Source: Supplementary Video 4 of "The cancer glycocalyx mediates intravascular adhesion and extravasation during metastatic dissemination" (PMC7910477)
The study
The authors grow perfusable human microvascular networks in fibrin gel inside microfluidic devices, from endothelial cells (HUVEC) and lung fibroblasts. They perfuse tumor cells through them and test what glycocalyx components, including hyaluronic acid and its receptor CD44, do in the interaction of tumor cells with vessels.

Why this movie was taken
It is one of two live confocal movies made to follow CD44 in tumor cells in real time. The tumor cells are MDA-MB-231 human breast cancer cells made to overexpress fluorescent CD44 (CD44s in an mCherry lentiviral construct). White = tumor cell CD44; green = GFP-expressing endothelial cells of the vessels. No label is mentioned for the fibroblasts or the matrix. Single panel, 18 frames, scale bar 30 µm. No clock is printed. The companion Video 3 has 30 min between frames; the description of Video 4 is cut off, so the same interval is likely but not confirmed, and the colours are also taken from Video 3.

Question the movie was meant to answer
How do the tumor cells behave over time after perfusion into the vessels, and where is CD44 located in them?

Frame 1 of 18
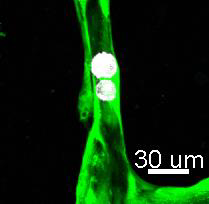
Two MDA-MB-231 breast cancer cells sit inside a living human microvessel, a tube of GFP-expressing endothelial cells that assembled in fibrin with lung fibroblast support; the fibroblasts and gel around it are unlabelled. The endothelium is the barrier a circulating tumor cell must cross to reach tissue, and its lumen is coated by a glycocalyx. Tumor cells carry their own coat, including hyaluronic acid held by its receptor CD44, which also connects to the cortical actin cytoskeleton through ERM proteins in other systems. Following CD44-mCherry tests whether the receptor redistributes as the cells arrest, adhere and perhaps leave.

At this moment the cells are arrested but not visibly invading. Both are round, about 19 and 15 µm across, with no protrusions, as expected of cells recently in suspension. They lie in tandem in a segment only about 20 µm wide, upstream or downstream of a wider branch point, and the larger one nearly spans the lumen, so physical trapping probably holds them, though adhesion could contribute. The endothelial wall looks continuous beside them. CD44 signal fills both outlines, but it is close to saturation, so membrane and internal pools cannot be separated. An endothelial cell or sprout with a vacuole-like ring lies along the vessel's outer side.

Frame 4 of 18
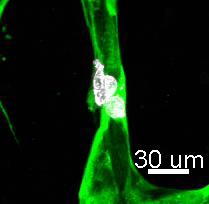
The larger tumor cell has begun to extravasate, while its neighbour remains in the lumen. Neither was firmly wedged at first: both slid about 10 µm along the vessel toward the branch point, pushed by residual flow or crawling, so adhesion probably had to stop them. The larger cell lost its roundness and pressed angular corners against both walls, as if gripping them. By the next frame, one interval later (probably about 30 min), a flattened process with short spikes had appeared on the outer side of the wall, beside the endothelial sprout. It now extends about 34 µm along the vessel while the rounded luminal part has shrunk. This fits one cell squeezing through a narrow endothelial opening, probably a junction. In other work MDA-MB-231 cells poke actin-rich protrusions through HUVEC junctional gaps, then spread beneath the monolayer over a few hours (PMC10238207). A daughter cell from division is less likely, since the luminal part shrinks as the outer part grows.

CD44 marks both portions. The outer one shows strong edges and dark internal gaps, suggesting receptor on the membrane and protrusions facing the matrix, but saturation prevents calling this enrichment. The second cell is slightly deformed against the opposite wall, without visible crossing. No wide breach is evident, though tumor signal hides the crossing site.

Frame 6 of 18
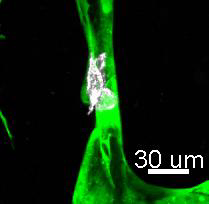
The first tumor cell has now probably completed its exit, or nearly so. Its rounded luminal part shrank further and then vanished while the outer body broadened and lengthened to about 44 µm, as if the last cell volume passed through the opening. Once outside, the cell spreads along the vessel instead of heading into the gel: it has a forked upper end, one arm lying over the vessel, and a spiky process below. It probably grips the endothelial basement membrane and nearby fibrin, though the projection cannot show whether that arm is outside the wall or still within it. CD44 follows the edges and processes of this spread cell, in a patchy, net-like pattern.

The second cell stays round in the vessel, and its dimmer interior now reveals a CD44 rim, as expected for a largely surface receptor. The dark lumen just beyond it has filled with GFP signal, so endothelial cells have probably spread or contracted there, narrowing or closing the channel. The wall shows no obvious lasting gap.

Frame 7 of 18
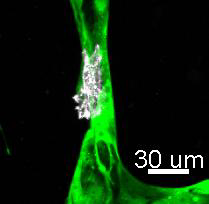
The second tumor cell has now left its rounded, arrested state and is probably following the first through the wall. Its smooth CD44 rim vanished within one interval, leaving only weak, patchy signal at its old position in the vessel, while blunt, CD44-bright lobes appeared on the outer side right beside it, reaching roughly 12 µm into the gel. The two cells now form one CD44-positive mass about 54 µm long. Exit near the first cell's site would fit a junction already loosened there, but that is a guess. The second cell may instead have flattened inside the lumen while the first made the new lobes, since their boundary cannot be resolved.

CD44 is bright along edges and lobe tips and in puncta across the bodies, consistent with receptor on ruffled, adhering membrane. The endothelium is remodelling too: GFP-rich cytoplasm that had filled the lumen now reaches further toward the branch point, as if an endothelial cell were spreading that way, and a narrow slit there has opened into an oval about 20 µm long, perhaps a vacuole or local lumen. The outer sprout persists, but the new lobes lie against its end. The wall beside the tumor cells shows no lasting gap.

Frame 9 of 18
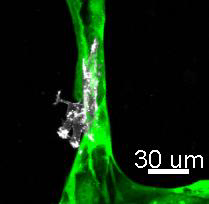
The tumor cells have moved from crossing to invading: at least one is now extending well into the fibrin. Its blunt lobes grew within one interval and then drew out into two dim stalks tipped with CD44-bright ruffled pads, while an upper arm thinned into a forked process reaching about 20 µm from the wall. That shape suggests actin-driven probing of and gripping on fibrin, with the thin arm either a probe or partly retracted.

The other CD44-positive body lengthened along the vessel to about 65 µm. These two parts are probably the two cells, although their boundary and the spindle's position inside or outside the wall remain unresolved. No rounded cell has reappeared in the lumen, so the second has spread, but this alone does not show on which side of the wall.

CD44 now clearly contrasts between bright tips and dim stalks, but folded membrane could produce this without true receptor recruitment. The endothelium beside the spindle is changing: the opposite wall has moved inward, and the GFP-rich cytoplasm has shifted toward the branch, dimming where it first filled the lumen, as if an endothelial cell were moving along the tube. The endothelial oval has opened into the branch lumen, favouring a local lumen over a closed vacuole, and the wall shows no lasting gap.

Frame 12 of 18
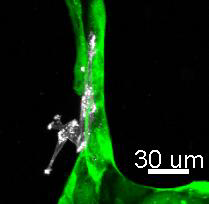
The invading tumor cell now migrates through the matrix in a mesenchymal way, gripping ahead and drawing its body after. Its leading tip advanced about 30 µm, at a fairly steady 8–11 µm per interval, while its stalk narrowed from a broad lobe to a taut-looking, roughly 26 µm process. The body followed by about 13 µm, probably by actomyosin pulling against the tip's hold on fibrin. The old upper arm retracted early, and a short arm with two knobs emerged in the last interval, so the cell is still testing directions. A CD44-positive foot beside the wall touches both tumor bodies, so which cell owns it is unclear.

The other cell narrowed into a spindle along the vessel. As its side horn withdrew, a stationary CD44-positive spot remained there, probably shed membrane or a retraction remnant.

CD44 persists at advancing tips and in body puncta, perhaps endocytic, strengthening the link with protrusions without proving recruitment. The GFP-rich endothelial cytoplasm has now reached the branch, leaving the segment where it first filled the lumen dim, so that filling was temporary. Endothelial strands at the branch merged into a V-shaped sheet, erasing the oval opening; no wall gap is apparent.

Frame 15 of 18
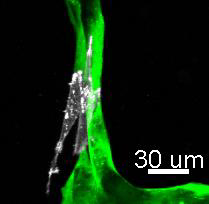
The invading tumor cell has changed course: its body moves back to the vessel and then along it, while its thin process keeps probing the fibrin in the opposite direction. The knobbed side arm retracted, and broad CD44-bright lobes formed against the outer sprout, so the cell now spans roughly 90 µm and is stretched between two footholds. The tip still gained about 14 µm, fastest in the last interval, but the body no longer follows it. A knot with a side spur marks where the tip had been, probably a lasting grip on fibrin.

As the body left, the foot beside the wall stayed and grew into a dim, fan-shaped sheet, so it more likely belongs to the spindle-shaped cell. The sheet lies beyond the GFP-positive wall with no endothelial signal beneath it, so if it is that cell's, part of the spindle cell is outside the vessel too. That cell thinned its upper process and sent a spiky arm across the vessel, whether around or inside it is unclear.

CD44 remains on the lobes, beads and puncta. The shed-looking spot disappeared where the lobes arrived, covered or perhaps taken up. The sprout's end shortened before being hidden.

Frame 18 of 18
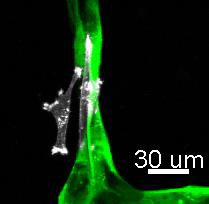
The two tumor cells have separated, confirming that the CD44-positive mass was two cells: one searches the fibrin while the other stays stretched along the vessel. The invading cell first withdrew its thin tip by about 15 µm to the earlier knot, where a broad pad formed, as expected if that grip held. The pad edged outward, then pulled back about 19 µm in the last interval, so the grip was temporary. Meanwhile the lobes against the sprout collapsed, exposing a CD44-positive spot at the place where the shed-looking one had been, so that spot was probably covered, not taken up. A slender arm now reaches it again; either a thin tether persisted or the cell regained an old attachment. With another arm pointing into the gel, it is probably testing competing footholds, with little net migration.

The spindle cell's foot narrowed while remaining continuous with it, supporting their link. Since most of this foot lies beyond the endothelial signal, both cells have very likely crossed the wall, the spindle cell at least partly. Its arm still crosses the vessel, which is now only about 7–8 µm wide there but shows no obvious gap.

CD44 is brightest at pads and arm tips, with dimmer bodies and puncta, consistent with receptor at adhesive protrusions, though folded membrane and saturation still prevent proof of recruitment.

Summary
Human endothelial cells form a perfusable tube in fibrin, and arrested tumor cells must cross its wall to reach the matrix. Assuming 30 min per frame, two rounded breast cancer cells began in a narrow segment and slid about 10 µm along it, so trapping by size was not complete and adhesion probably helped hold them. By about 1 h (frame 3), one had extended a process outside; its luminal part then shrank, and by 2.5 h (frame 6) it had probably crossed, presumably by actin protrusion and contraction through a small opening. The second lost its rounded form by 3 h (frame 7), probably also leaving, though which cell became which is uncertain. From 4 to 5.5 h, one cell gripped fibrin with thin processes while the other stretched along the vessel. The invading cell then reversed toward the vessel, withdrew its tip, and by 8.5 h (frame 18) was separate, still testing footholds. The endothelium remodelled throughout: GFP-rich cytoplasm filled the lumen near the second cell, then shifted toward the branch, and the segment narrowed, without an obvious lasting gap.

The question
The movie answers the behaviour part fairly clearly: tumor cells arrest round, at least one extravasates (frames 3–6), and at least one then migrates in the matrix, protruding and retracting (frames 9–18). The second exit is very likely at least partial, because by frame 18 one cell is in the gel and the other has a foot with little or no endothelial signal beneath it; the rest of that cell may lie on either side of the wall. In the companion Video 3, one cell crosses in a similar way while another stays round in the lumen, so arrest alone does not guarantee exit. CD44 location is answered partly. It fills the saturated round cells in frame 1, forms a surface rim on the second cell in frame 6, and is brightest at protrusion tips and pads, with puncta in the bodies, in frames 9, 12 and 18. CD44 therefore persists through exit and invasion at matrix-contacting sites. Folded membrane, saturation and overexpression prevent proof of active recruitment; CD44s overexpression itself promotes lamellipodia in luminal-type breast cancer cells (PMC10569302). Nothing here tests whether CD44 or hyaluronic acid is required.

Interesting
First, the spindle-shaped cell stays along the vessel, as MDA-MB-231 cells do on HUVEC networks in other work (PMC8331046), and its arm crosses a narrowed segment. The segment shrank from about 18 to 12 µm by frames 10–12, before the arm was distinct (frame 13), and then to about 7–8 µm. The arm therefore cannot explain the early narrowing; the spindle body or the endothelium itself may. Confidence is moderate for the association and low for squeezing. Basement membrane staining in three dimensions, perfused dextran, and laser cutting of the arm would test this.

Second, the second cell apparently emerged beside the first's exit site. The first may loosen a junction for followers, but confidence is low with one pair. VE-cadherin imaging and exit-site statistics against chance would help.

Third, a CD44-positive spot remained where the spindle cell's horn had withdrawn (frame 10), was covered by the invading cell's lobes (frames 15–16), reappeared at the same place (frame 17), and was reached again by an arm (frame 18). It could be shed membrane, a retraction fibre remnant or an old adhesion that guides return. Confidence is moderate that one lasting spot is involved, low for guidance. A membrane dye with paxillin imaging, and ablation of the spot, could separate these possibilities.

